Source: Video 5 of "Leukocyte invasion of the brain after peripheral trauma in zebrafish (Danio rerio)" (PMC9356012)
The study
The authors amputate the tail tip of anaesthetised zebrafish larvae at 3 days post-fertilization, as a model of injury far from the brain, and use live light-sheet imaging, an il1b mutant and other assays to ask how immune cells and the brain respond.

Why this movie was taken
It belongs to a set of time-lapse movies of leukocytes in different parts of the head at 4 days post-fertilization, about one day after the tail injury in injured fish. This one is of the mid-hindbrain boundary region. The line is Tg(kdrl:GFP;coro1a:DsRed): kdrl:GFP marks endothelial cells of blood vessels (the whitish network here) and coro1a:DsRed marks leukocytes (magenta), a label that covers macrophages, neutrophils and lymphocytes. Single panel; a red arrow points out a leukocyte to follow. The caption does not say whether this larva was injured. Frame interval, duration and scale are not given for this file.

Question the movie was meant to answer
Do leukocytes in this region move or change shape over time, and if so, where do they go relative to the vessels and the brain?

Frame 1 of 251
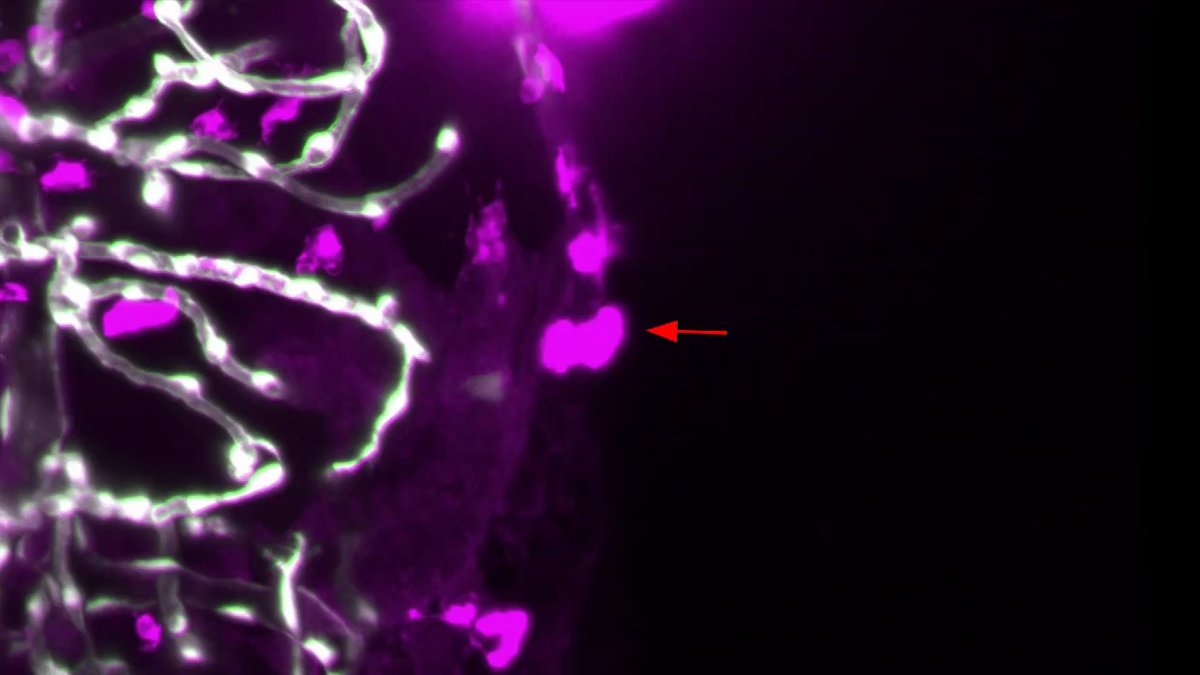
The brain of this 4-day larva is fed by a young vessel network, and leukocytes patrol or settle around it. kdrl:GFP outlines endothelial tubes, with cell bodies bulging from thin walls and paler lumens between them; the blunt ends may be growing tips or places where a vessel leaves the imaged volume. coro1a:DsRed marks leukocytes through coronin 1a, an actin regulator, so it cannot by itself separate macrophages, microglia and neutrophils. In other zebrafish work, macrophages colonise the brain from about 2 to 3 days onward and become microglia, largely drawn by dying neurons. The study asks whether a distant tail wound changes such traffic, with IL-1β as a candidate signal, though this larva's injury status is not given.

Leukocytes already occupy several niches. Irregular cells with short processes, probably macrophages or early microglia, lie between the vessels. A large, smooth-edged cell sits against a vessel loop, where a small protrusion overlaps the endothelium, suggesting contact but not proving it in a projection. The arrowed leukocyte lies outside the vessel network, at the head's outer margin near others strung along that edge. It is compact and two-lobed, so it may be one deforming cell or two touching. Movement cannot yet be judged.

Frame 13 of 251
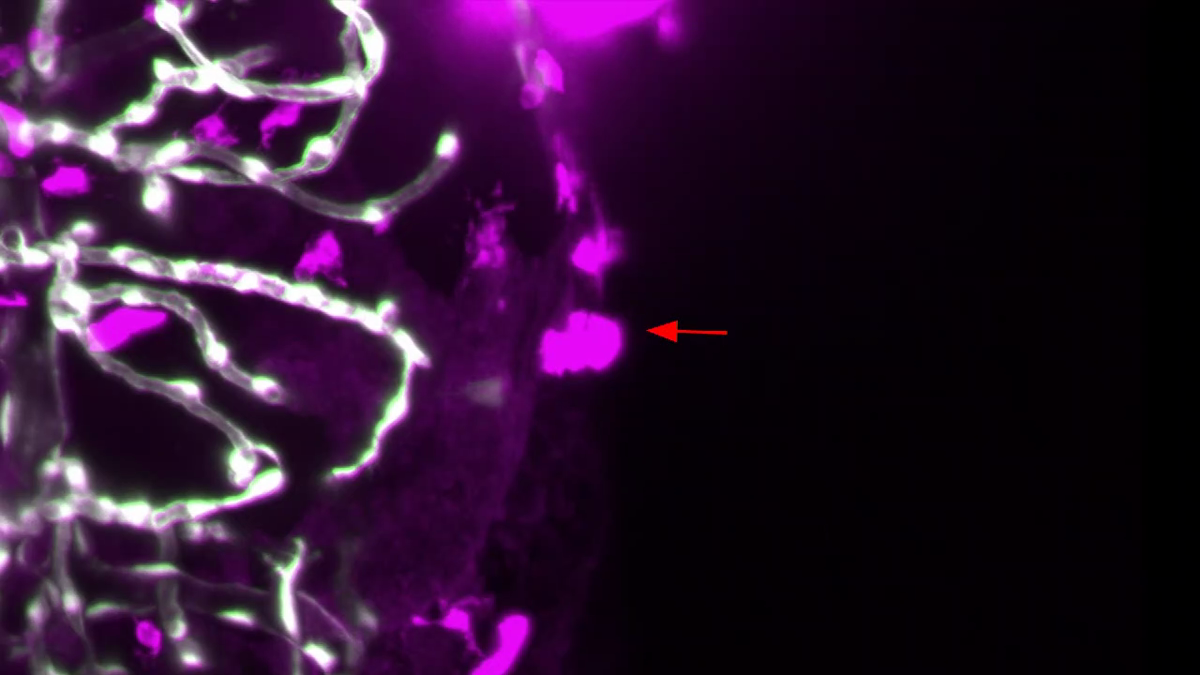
The leukocytes are remodelling and shifting within a stable vascular scaffold. The large smooth cell in the vessel loop has withdrawn the small protrusion from one branch and slid toward the loop's base, where its broad end now overlaps the opposite branch and the other end tapers behind. This polarised shape suggests actin-driven crawling, with a broad front and a trailing rear, so its earlier overlap with the endothelium was brief; the projection still cannot prove contact.

The arrowed leukocyte stays at the head margin but has filled in the notch between its lobes, which fits one cell rounding up, though two pressed together remain possible. Farther along the margin, a hooked leukocyte has straightened into an elongated body, while the irregular cells among the vessels mostly rework short processes in place, as tissue-resident macrophages or microglia would.

All this happens in one early step, followed by identical images, probably a held time point rather than a pause by the cells, so speed cannot be judged.

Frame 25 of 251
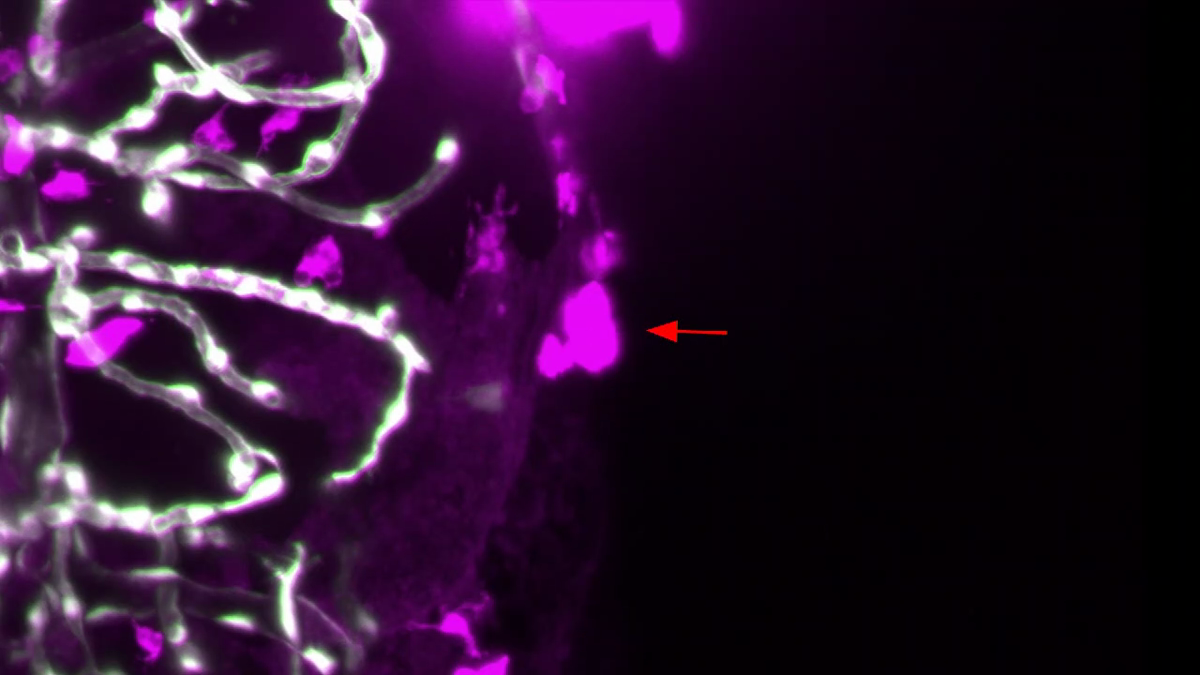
The large leukocyte in the vessel loop keeps crawling in the direction it had begun: its broad front has passed across the loop's lower branch and now emerges on the far side, with the narrower rear still inside the loop. It keeps a smooth, compact body, consistent with amoeboid movement over or under the vessel. The endothelial tube stays undistorted, and the projection cannot tell this from crossing the wall.

The arrowed leukocyte remains at the head margin but has pushed its main body toward the neighbouring leukocyte, while a smaller lobe toward the brain is again set off by a notch. The earlier filled notch was therefore not lasting rounding; one cell remodelling its cortex, or two cells shifting against each other, still fits.

Beside the long vessel, an irregular leukocyte shows rounded, dim-centred compartments, probably phagocytic vacuoles, which would favour a macrophage or microglial identity. Farther along the margin, the elongated leukocyte has largely left view. This is again one recorded step.

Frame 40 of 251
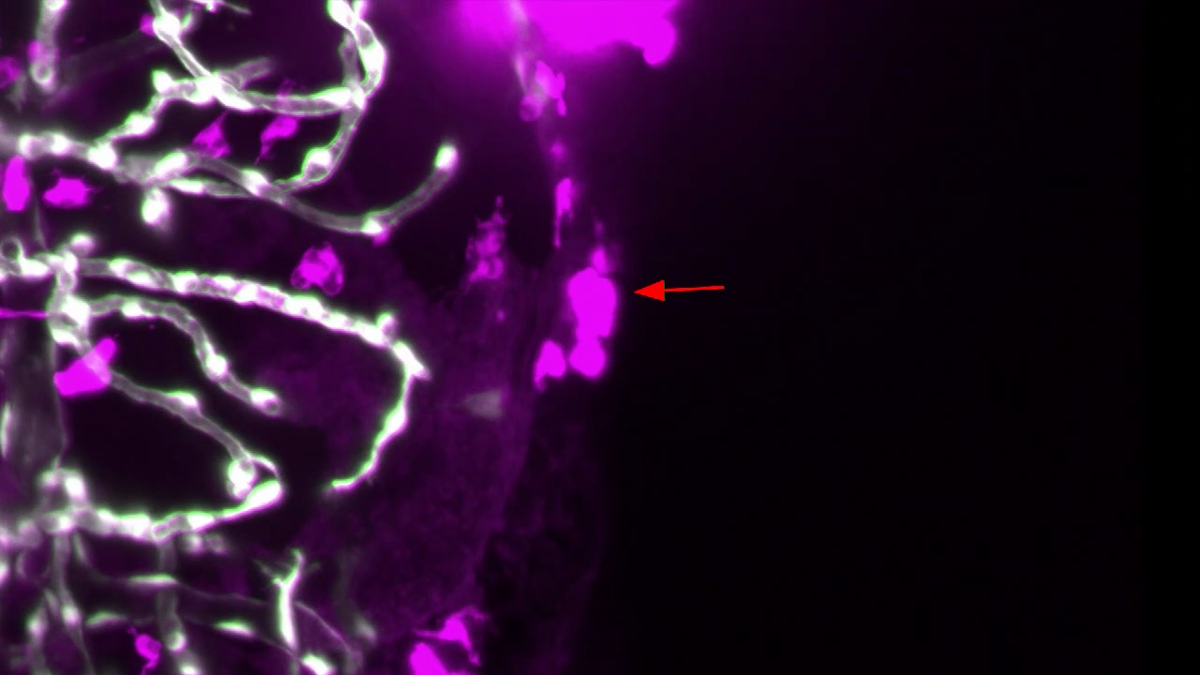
The large leukocyte is completing its passage across the lower branch of the vessel loop. Over two recorded steps most of its body has come out on the far side, leaving a shortening rear inside the loop. Its front now spreads toward the midline while the rear stays narrow, probably through actin-driven spreading ahead and myosin contraction behind. The branch keeps its shape, so passing over or beneath it is the simplest reading.

At the head margin, the small lobe now stands apart from the arrowed body, favouring a cluster of separate cells over one remodelling cell. The arrowed body has lengthened along the margin toward its neighbour and narrowed at a waist, either one cell stretching or two more in contact. Farther caudally, the leukocyte that had left view comes back nearer the hindbrain vessels; a neighbouring view of this larva (Video 7) follows it without a break, so it is moving from the head's side toward the brain.

Near the midline, another leukocyte has pulled clear of its vessel and moved caudally. A slender process now reaches the loop's base; Video 6 shows it is the tip of a spindle-shaped leukocyte lying across the midline. The vacuolated cell stays beside its vessel with its rounded compartments still present, strengthening the case for a phagocyte.

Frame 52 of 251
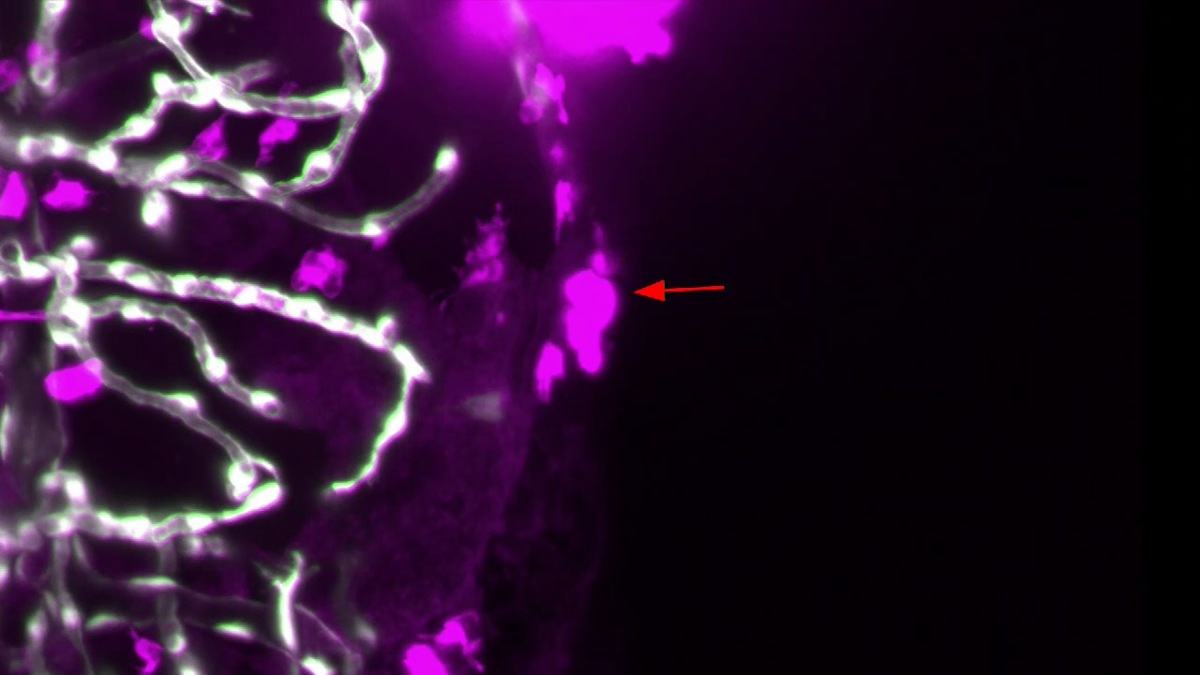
The large leukocyte has pulled its rear out of the vessel loop, nearly completing its passage. The narrow tail is gone, leaving a compact, blunt body on the far side with only one corner overlapping the branch. The front advances little as the tail shortens, so this step is mainly rear retraction, probably driven by myosin contraction and release of adhesions. The endothelial tube again keeps its course.

At the head margin, the small lobe has stretched along the edge away from the arrowed body, further support for its being a separate cell. The arrowed body stays in place, but its waist has broadened and its far end tapers, so two touching cells or one reshaping cell both remain possible.

The vacuolated cell rearranges its compartments without leaving its site, as a settled phagocyte might, while a spiky leukocyte nearer the margin extends fine processes toward the brain. Motile and stationary leukocytes thus coexist here. All of this falls within one recorded step.

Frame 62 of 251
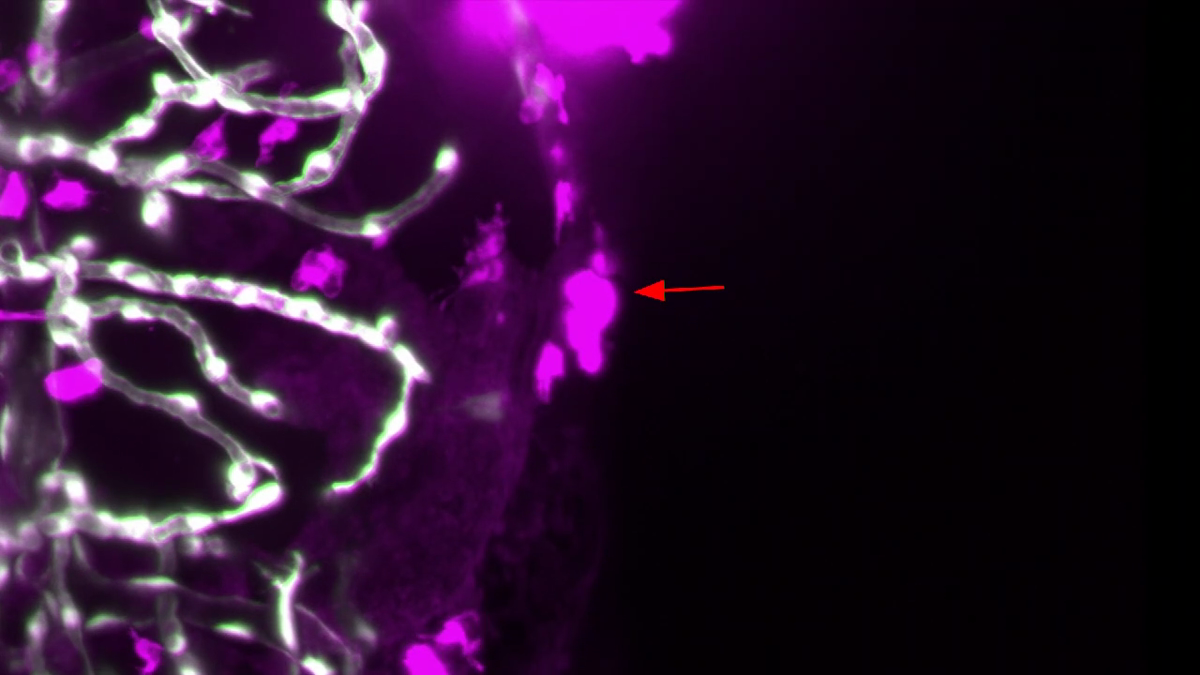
No leukocyte or vessel visibly changes over this interval. The large leukocyte still has one corner overlapping the branch it has just crossed, the arrowed body keeps its broad waist and tapered end, and the vacuolated cell holds the same compartments beside its vessel.

Even the fine processes of the spiky leukocyte toward the head margin are unchanged. Living macrophage processes usually extend and retract continually, so this complete stillness across motile and settled cells alike most likely reflects a held time point, not a shared arrest. It therefore says nothing about whether the large leukocyte has paused after clearing the branch, or whether the arrowed body is one cell or two.

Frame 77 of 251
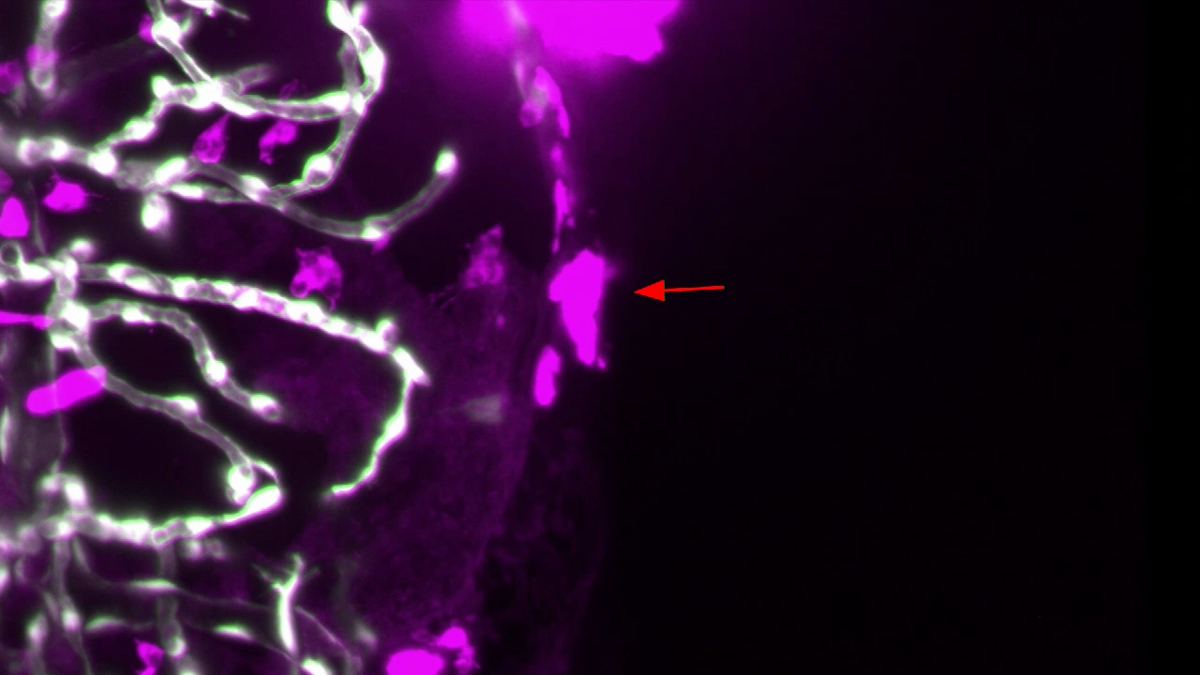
The large leukocyte resumes crawling away from the vessel loop, so the earlier stillness was not a lasting arrest. It first compacts into a smooth, rounded body as its corner draws in, then stretches into a rod whose front reaches toward the midline while its rear still overlaps the branch. This alternation of contraction and extension fits amoeboid motility, probably actin-driven protrusion ahead with the rear still held or adherent. The branch keeps its course.

At the head margin, the arrowed body first roughens its outline with short projections, then bulges toward the brain and reaches farther rostrally along the edge while its far end stays tapered. It is remodelling and shifting, but has not left the margin or entered the brain tissue. The small neighbouring cell remains separate and smooths into an oval. Farther caudally, the leukocyte that came in from the head's side stretches toward the hindbrain vessels, so one peripheral cell here is advancing brainward while the arrowed group stays at the edge.

The vacuolated cell keeps its site and compartments but extends a short process toward the adjacent vessel, as a surveying phagocyte might. These changes occupy two recorded steps, with held images between.

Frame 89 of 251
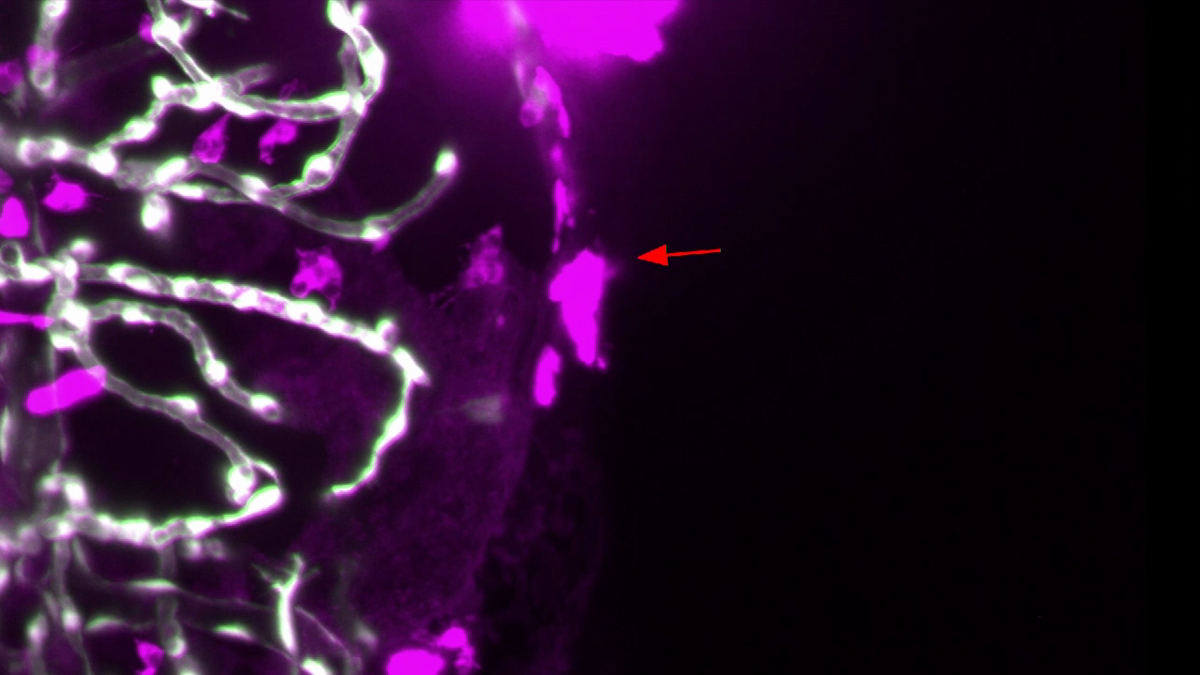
No leukocyte or vessel visibly changes over this interval, so this is most likely another held time point. The large leukocyte keeps its rod shape with its rear over the branch. The vacuolated phagocyte keeps the same compartments, and the cluster at the head margin keeps its outline, including its bulge toward the brain, tapered end and separate oval neighbour. Simultaneous stillness in crawling and settled cells is not evidence that their actin-driven movement has stopped.

Only the annotation arrow moves, from the middle of the marginal body to its broad end, nearest the leukocytes strung along the margin. This is not migration of the marked leukocyte. The authors may be singling out that end because a cell or protrusion there is about to move, which would fit the marginal body being more than one cell, but no boundary or separation is visible yet.

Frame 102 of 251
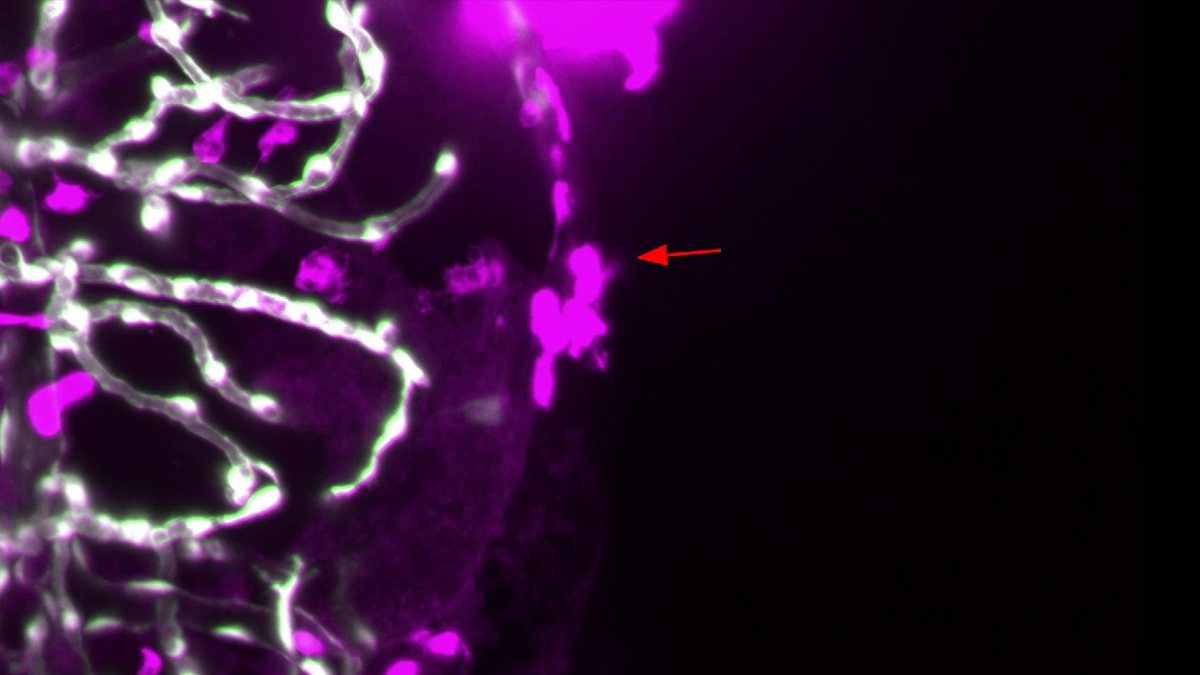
The body at the head margin now looks like several leukocytes in contact, supporting the earlier suspicion that it is not one cell. It first resolves into three lobes. The brainward lobe then shifts along the margin until it touches the small oval neighbour, while the arrowed lobe stays near its site, joined to the rest by a narrowing waist. The outer lobe becomes ragged, with short projections. Different behaviours side by side suggest independent actin control in each cell, though one highly lobed cell is not fully excluded. None has clearly entered the brain.

The large leukocyte broadens its midline end, then bends into an L as that end turns along the midline and the rear draws back toward the branch. This probably reflects steering by a new protrusion, perhaps around an obstacle.

The spiky leukocyte extends a process toward the brain, then retracts its spike and flattens into a compact, vacuolated body, so it too may be a phagocyte. The vessels keep their course through these two recorded steps.

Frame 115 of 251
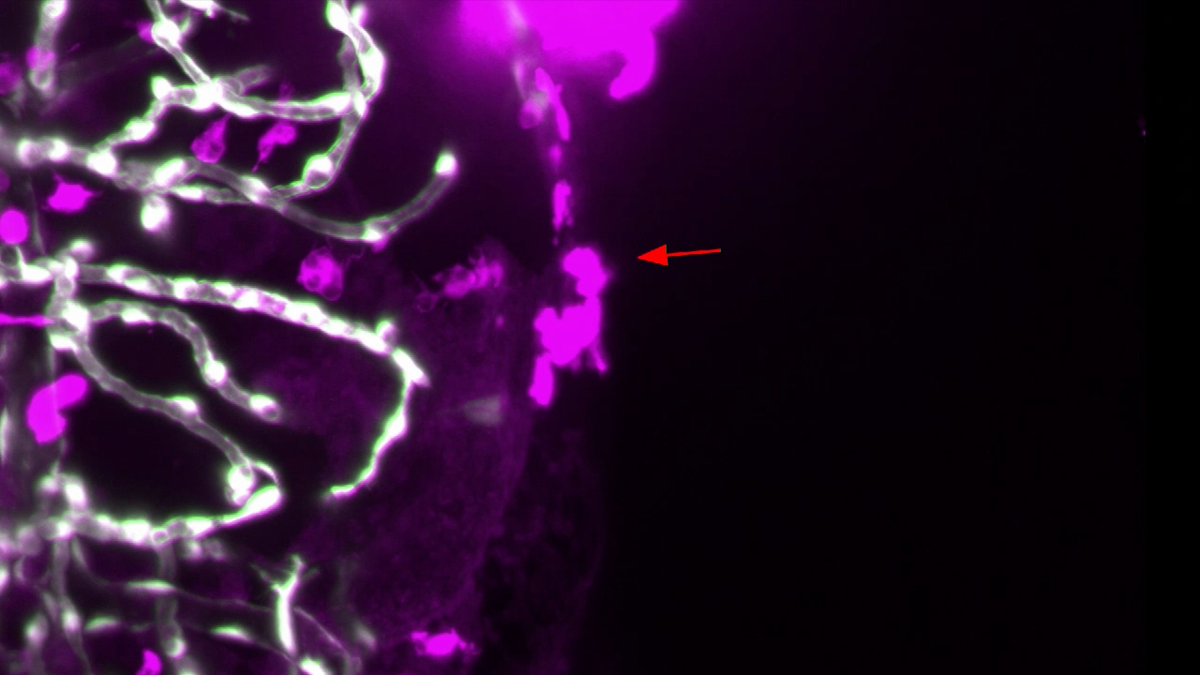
The head-margin leukocytes keep reshaping while staying in contact, and phagocyte-like cells probe the tissue around them. The arrowed lobe broadens and hooks toward the brain but remains joined to its neighbours. The brainward lobe loses its smooth outline and draws in, while the outer lobe extends a straight process along the margin. This looks like local protrusion and retraction, probably driven by cortical actin, without net entry into the brain. A neighbouring marginal leukocyte loses most of the fine process that had pointed toward the cluster.

The formerly spiky leukocyte stretches brainward, its rounded compartments spreading along the extension and ending in a ring. The vacuolated cell by the vessel sends out a thin, looped process. Ring-shaped tips could be phagocytic cups or vacuoles, though no engulfed target is visible.

The large leukocyte shortens and thickens its bent arms, suggesting contraction after turning. Two caudal leukocytes leave view. The one that had been advancing toward the hindbrain moves out caudally and is still present in the neighbouring view of this larva (Video 7); a small one beside a vessel, seen only at the previous time point, has moved on or changed depth. All of this occurs in one recorded step; the vessels hold their course.

